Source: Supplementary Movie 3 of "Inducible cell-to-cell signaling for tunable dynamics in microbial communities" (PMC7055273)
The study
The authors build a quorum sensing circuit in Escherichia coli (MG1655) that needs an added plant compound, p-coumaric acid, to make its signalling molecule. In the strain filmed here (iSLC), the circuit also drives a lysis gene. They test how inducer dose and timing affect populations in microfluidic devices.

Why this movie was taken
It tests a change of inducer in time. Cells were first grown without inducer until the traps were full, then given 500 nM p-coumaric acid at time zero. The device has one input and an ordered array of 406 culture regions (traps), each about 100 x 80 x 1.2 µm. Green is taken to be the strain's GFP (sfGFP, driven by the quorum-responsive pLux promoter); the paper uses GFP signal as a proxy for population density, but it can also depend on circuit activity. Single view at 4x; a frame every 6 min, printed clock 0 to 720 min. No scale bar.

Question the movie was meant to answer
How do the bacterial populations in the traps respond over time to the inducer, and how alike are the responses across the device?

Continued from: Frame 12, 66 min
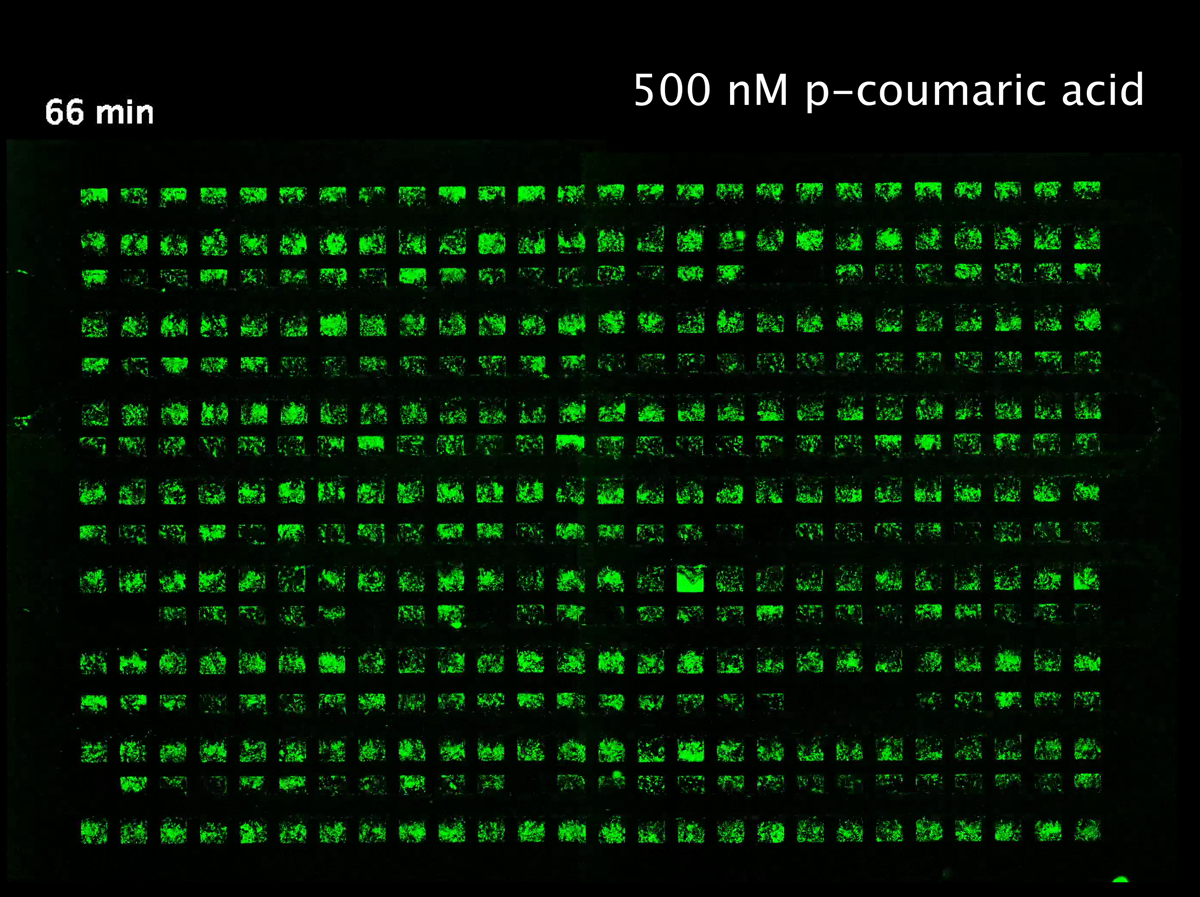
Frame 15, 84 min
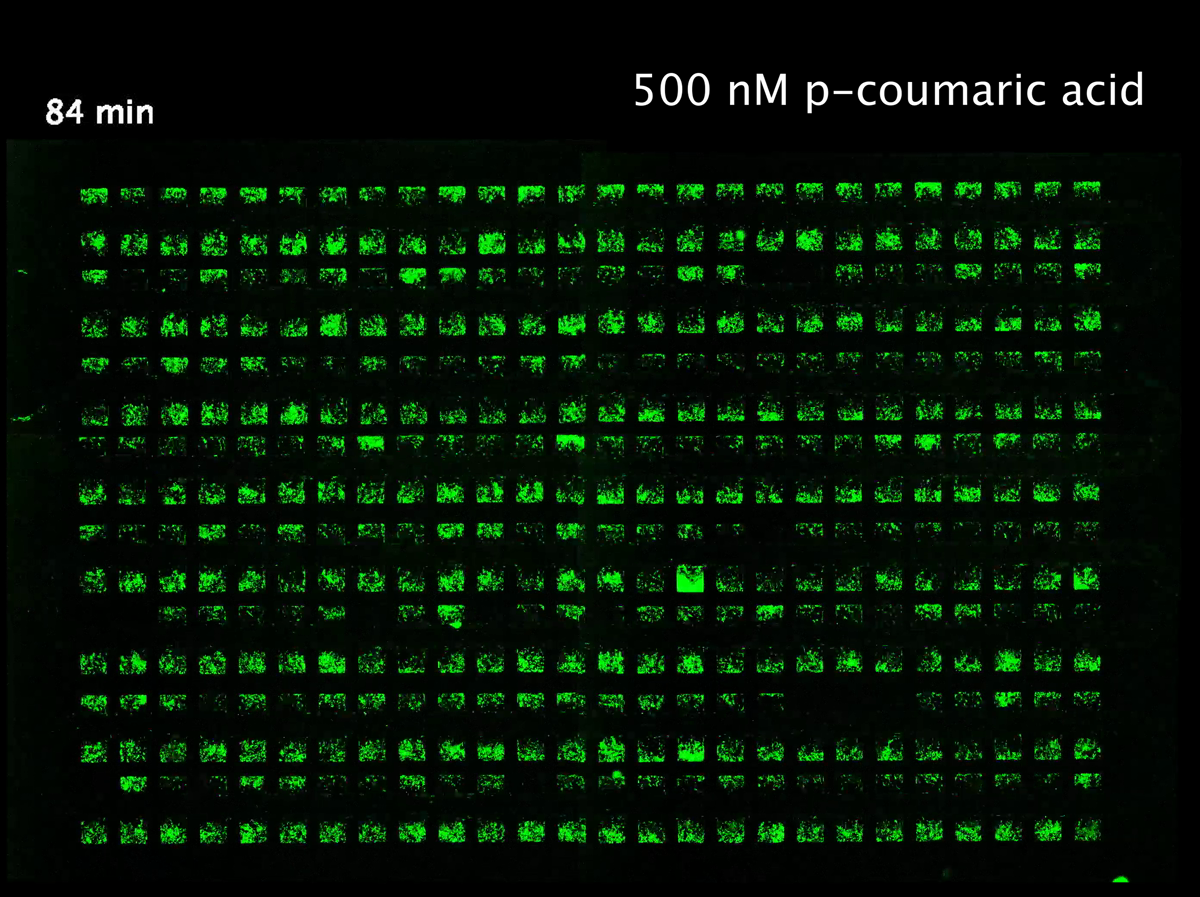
The populations are now losing sfGFP-bright cells faster than they replace them. Mean sfGFP falls about 10% from its 66 min peak, in 84% of traps, and almost all of the loss is on the channel side: that half drops about 21%, the half facing the paired row 2%. Weak traps in the lower rows thin most, some holding only scattered expressing cells, while strong traps keep dense patches at the back.

Lysis is the likeliest cause, because it follows strong pLux activity in distant traps, though outflow could contribute. Channel-side cells get fresh nutrients and probably divide fastest. If the circuit uses the phage lysis protein E, which blocks cell-wall synthesis and bursts cells as they form a septum (PMC2912849), growing cells would die first and slow cells at the closed back later. Retained signal alone would predict the opposite.

The material at the device-edge turns dims after 72 min, but specks along the channels between rows persist, so shedding of cells or debris continues. The early bright trap's slanting gap has largely refilled, so it was probably local movement or transient loss.

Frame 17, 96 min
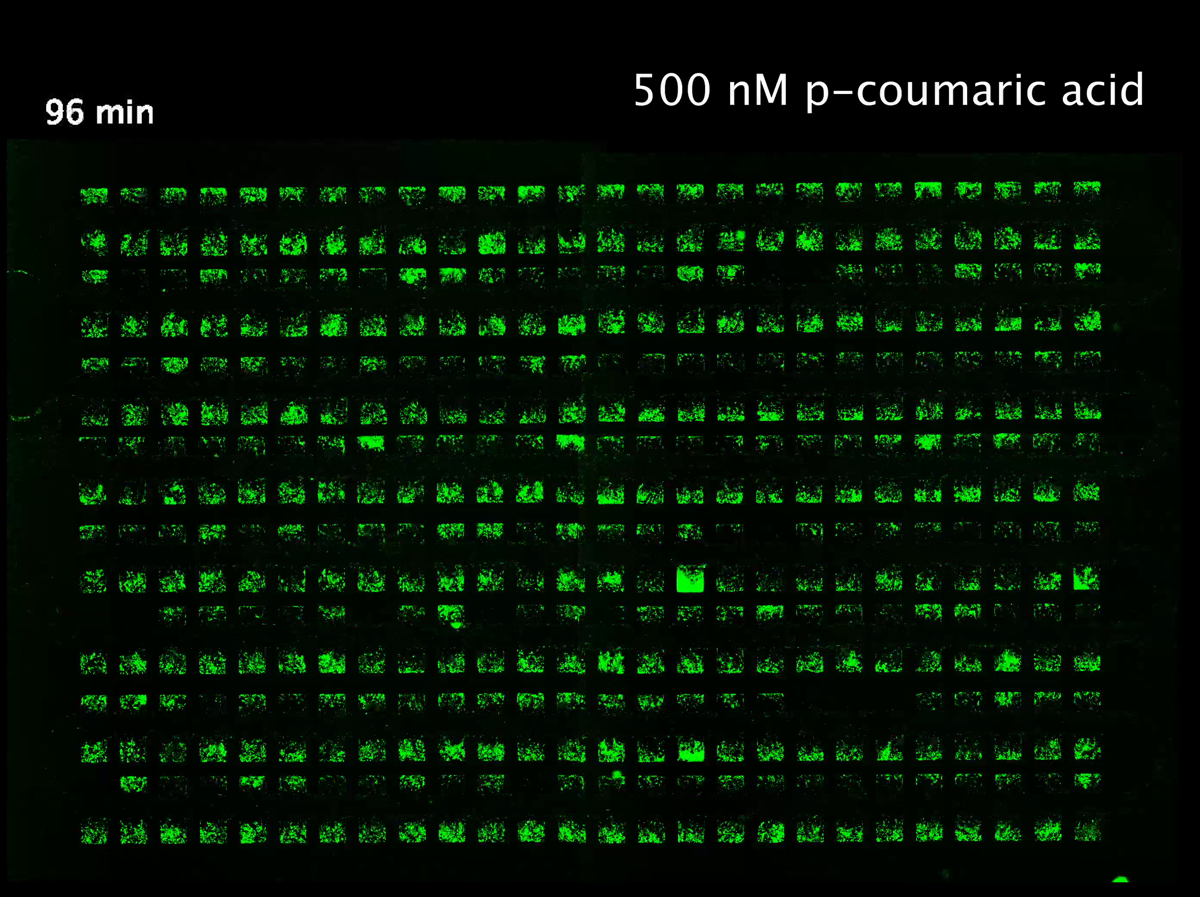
The populations keep losing sfGFP-bright cells, and the loss is now device-wide: 99% of traps are dimmer than at 84 min, by about 11% on average. The channel side still loses faster than the side facing the paired row, about 16% against 8%, and weak traps faster than strong ones, about 18% against 10%. Some lower-row traps keep only a line of expressing cells along the back, and one trap in the upper part of the device that was almost solidly lit at 84 min is broken into clusters. The early bright trap is an exception and stays fully lit.

Faint sfGFP specks still trace the channels and are visible at turns on the device edges, so cells or burst-cell debris are leaving the traps, which fits lysis but also simple overflow.

The traps therefore share the direction and start of the decline. What they lack is an abrupt collapse: cells within a trap probably reach a lethal dose of lysis protein, or the growth state that lets it act, at different times.

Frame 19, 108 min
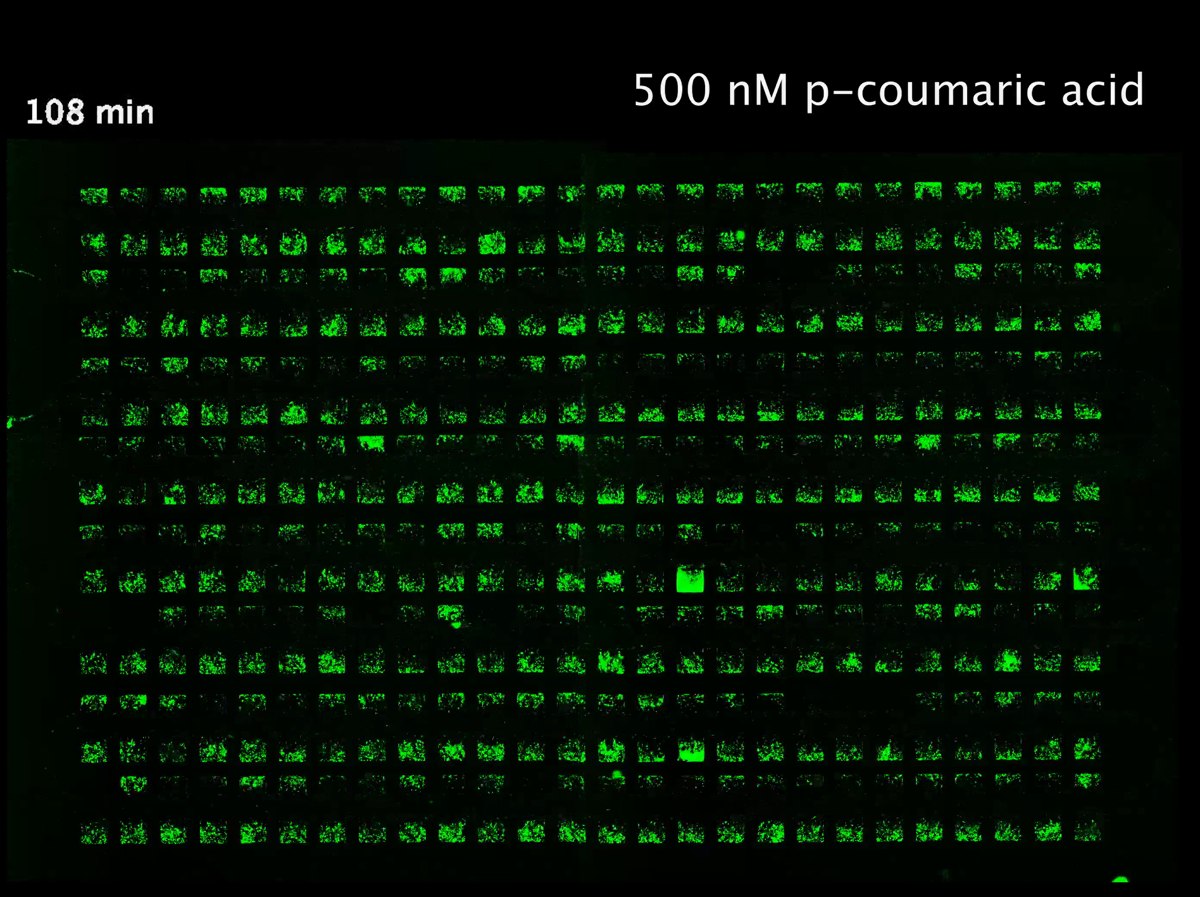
The populations continue a device-wide decline. sfGFP falls another 14% in these 12 min, to about 69% of its peak, and 99% of traps are dimmer; a quarter of them have already lost half of their own peak. The strongest quarter loses about 12% and the weakest about 20%, so traps differ in pace rather than in direction. One mid-device trap that held broad patches at 96 min now has a sparse centre, some weak lower-row traps keep only a few expressing cells, and the early bright trap stays densely lit.

Such a shared but graded loss suggests that the common inducer has pushed nearly every population past the point where growth can keep up, while each trap's own growth, signal retention and cell loss set the pace. Lysis of cells at different times probably dominates; outflow and dilution of sfGFP by division would look similar here.

At one channel turn on the device edge, sfGFP-bearing material is brighter by 108 min, so shed cells or debris are probably collecting there. That supports export from traps without showing whether those cells burst.

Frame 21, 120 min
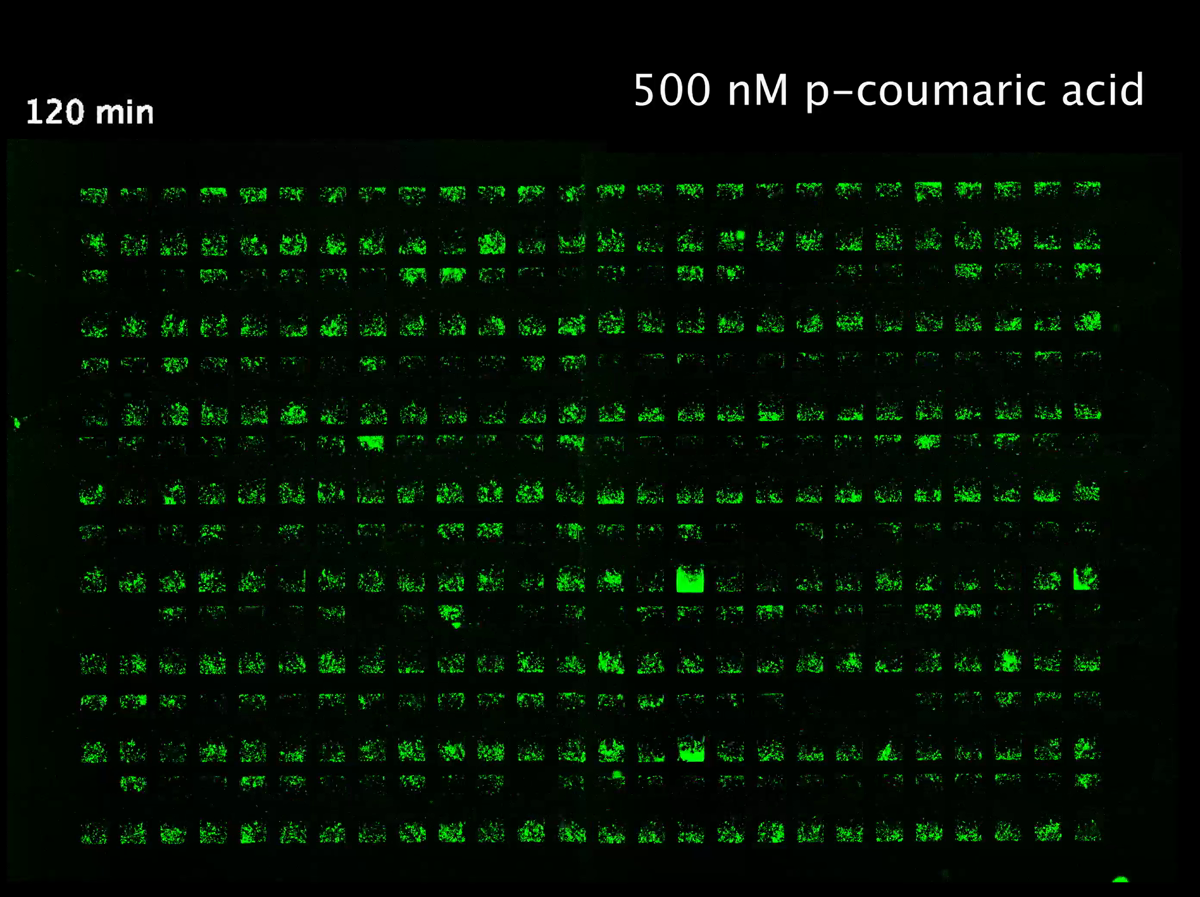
The populations keep losing sfGFP-bright cells at an even pace, again without abrupt collapse or rebound. Another 15% of the signal goes in these 12 min, in 99% of traps, leaving mean sfGFP about 40% below its peak and more than a third of traps below half of their own peak. One upper-device trap that was broadly lit at 108 min now keeps expressing cells mainly along the side facing the paired row. That repeats the general retreat to the closed back, now about 1.8 times as bright as the channel side.

The decline has run for about 54 min, probably more than one doubling for well-fed *E. coli*. Survivors are therefore not visibly restoring the bright population, perhaps because continuing lysis outpaces growth, or because new cells express little sfGFP.

Only a very few dense traps, including the early bright one, barely change. Their persistence could reflect cells that express sfGFP but resist lysis, though this is a guess. The material at the device-edge channel turn shrinks, so shed cells or debris are again being carried off.

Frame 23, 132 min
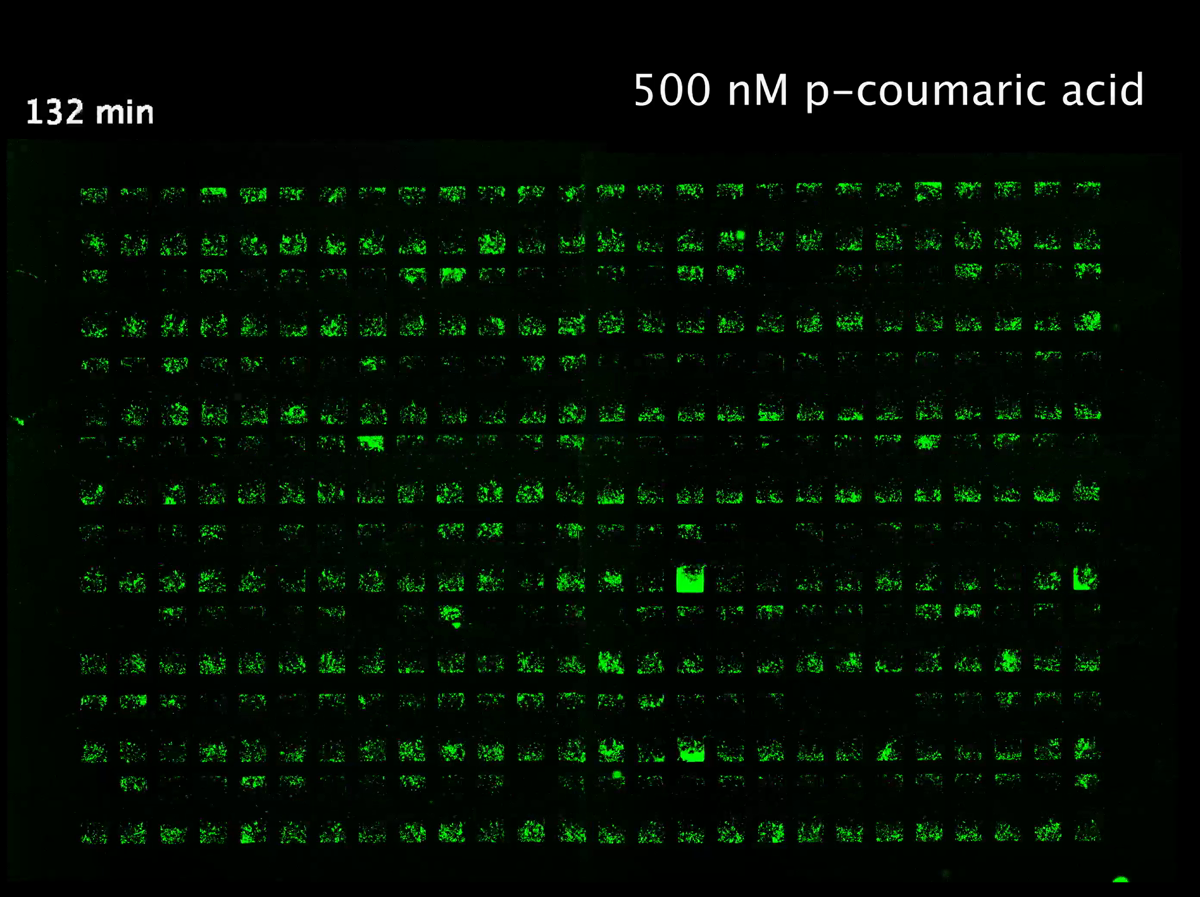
The typical population has now lost about half of its peak sfGFP, 66 min after the peak. The signal falls another 15% in these 12 min, in 99% of traps, with no abrupt collapse and no rebound, and most traps keep their rank. The channel side and the back now lose at the same rate, so the loss has reached the retained cells.

Many clusters hold their place. A ring of expressing cells in one upper-device trap, for example, remains recognisable at 132 min. In a full trap of fast-growing cells, division should push cells near the opening by tens of micrometres in this time, so such persistence suggests that many bright cells are growing slowly or are held in place. Making lysis protein and sfGFP may burden them, though this is a guess. It weakens outflow and growth dilution as causes of the thinning, and so favours cells bursting where they sit, but single bursts remain unresolved.

The densest traps persist. The early bright one keeps a wedge-shaped gap on its channel side, already there at 108 min, which neither refills nor spreads in this interval.

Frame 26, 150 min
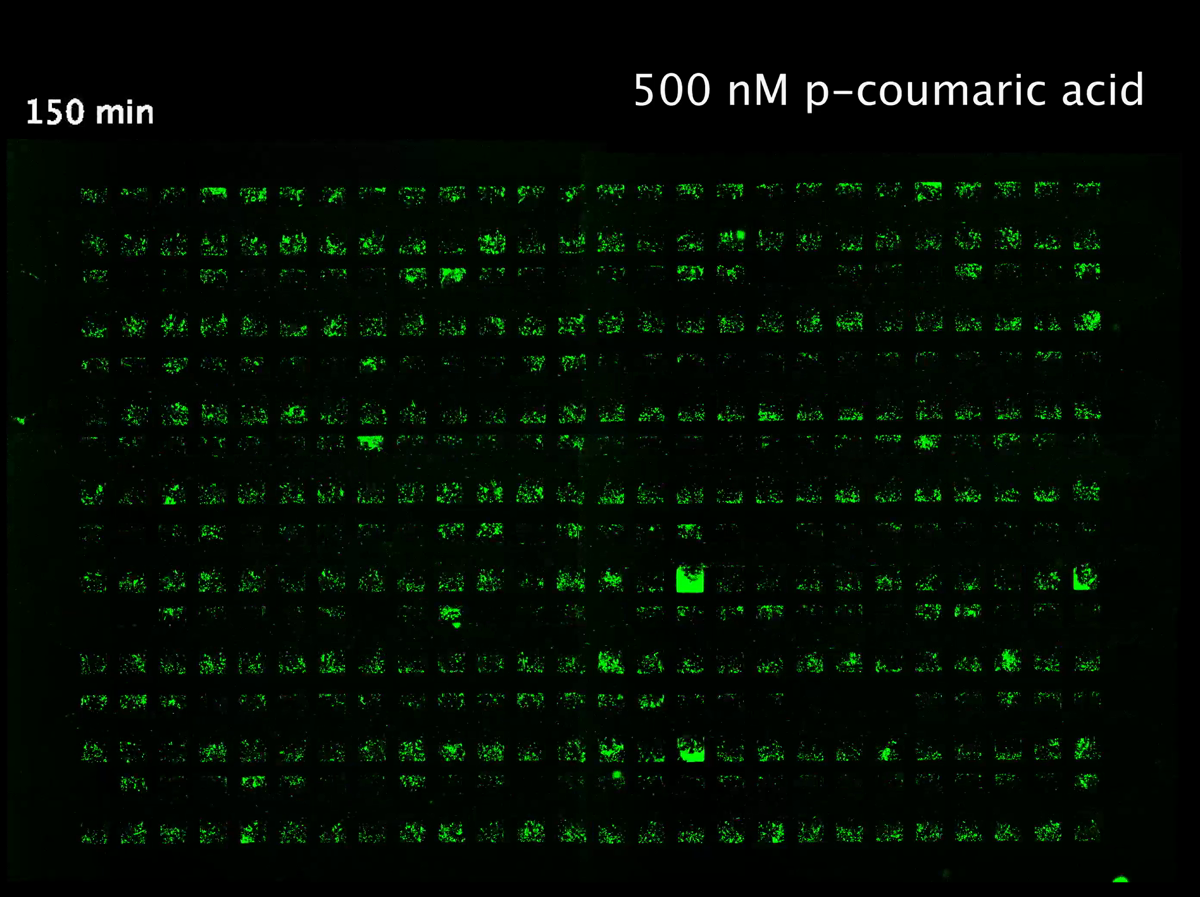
The populations continue to lose sfGFP-bright cells, about 19% in these 18 min, with no collapse or rebound; four traps in five are now below half of their own peak. The loss has moved to the back of the traps: the half facing the paired row drops about 21% and the channel half 14%, so the advantage of the closed back is shrinking. Retention there delayed the loss but does not protect most cells. Many individual clusters stay in place while others vanish around them, which again fits scattered lysis of slow-growing or held cells better than outflow, though declining expression could contribute.

The early bright trap still has its ragged gap at the channel side. A clump of bright cells at its corner moved out into the channel by 138 min, and faint sfGFP trails along the channel, so it sheds cells or debris. Its signal remains solid toward the paired row. Another strong trap, two pairs of rows below, also keeps a solid band toward the paired row but a patchier opposite side. Lysis-resistant variants remain possible in these few traps.

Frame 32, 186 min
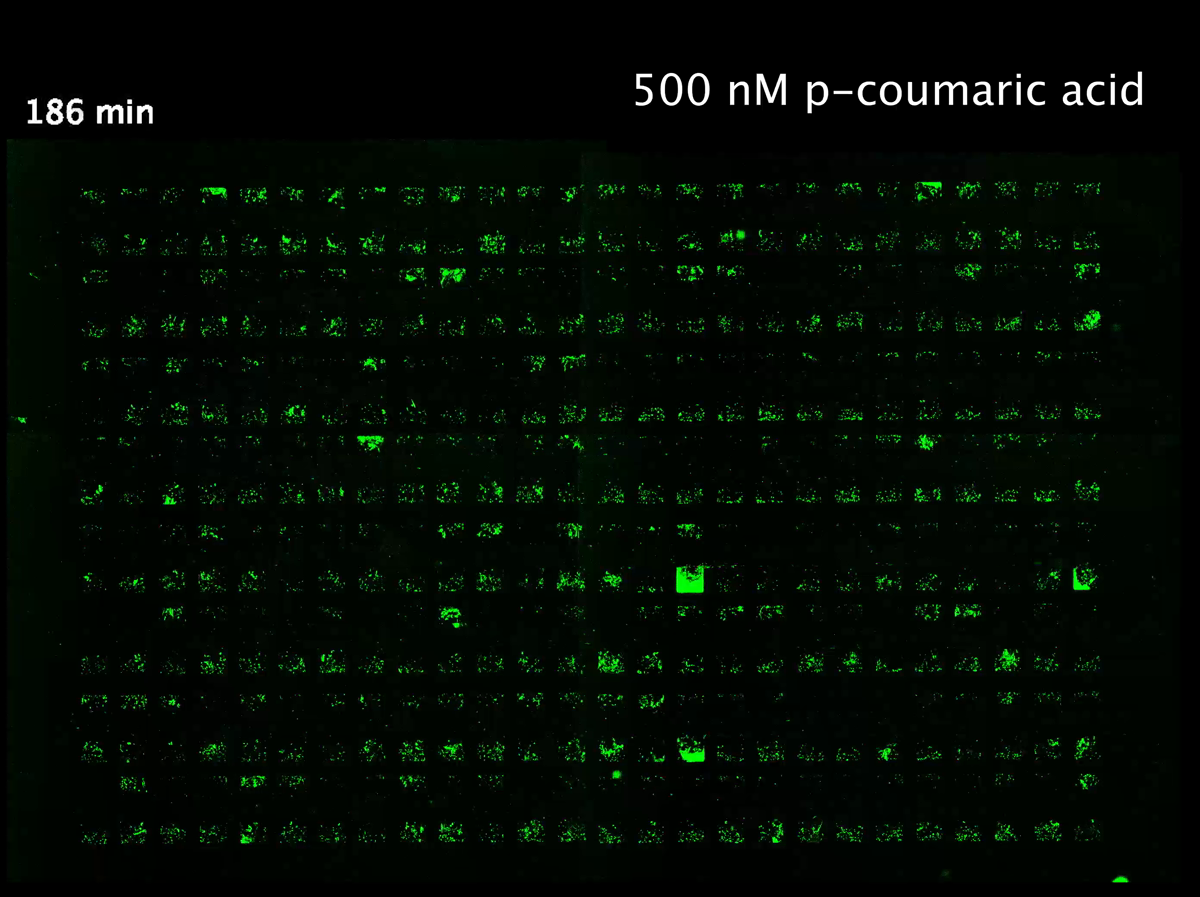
The populations keep losing sfGFP-bright cells through 186 min, but more slowly: about 24% in 36 min, or some 9% per 12 min against 15% earlier. There is no abrupt collapse and no regrowth of bright cells. Mean sfGFP is about 30% of its peak, and 94% of traps are below half of their own peak, so the kill is shared across the device even though its extent differs from trap to trap. Slowing is expected if the most susceptible cells have already gone.

Many surviving clusters keep their shape and place for these 36 min, while the speckle around them disappears with no clear movement toward the channel. Cells bursting or dimming where they sit explains this better than steady outflow from a growing layer. Growth of the bright cells is probably slow or arrested, perhaps from making lysis protein. Nonfluorescent survivors could still occupy the gaps, and bleaching or focus drift may add a little to the dimming.

The early bright trap partly refills toward its channel side, whereas the strong trap two pairs below stays patchy there. Rapid expansion or resistance to lysis remains possible in the former, but neither is shown.

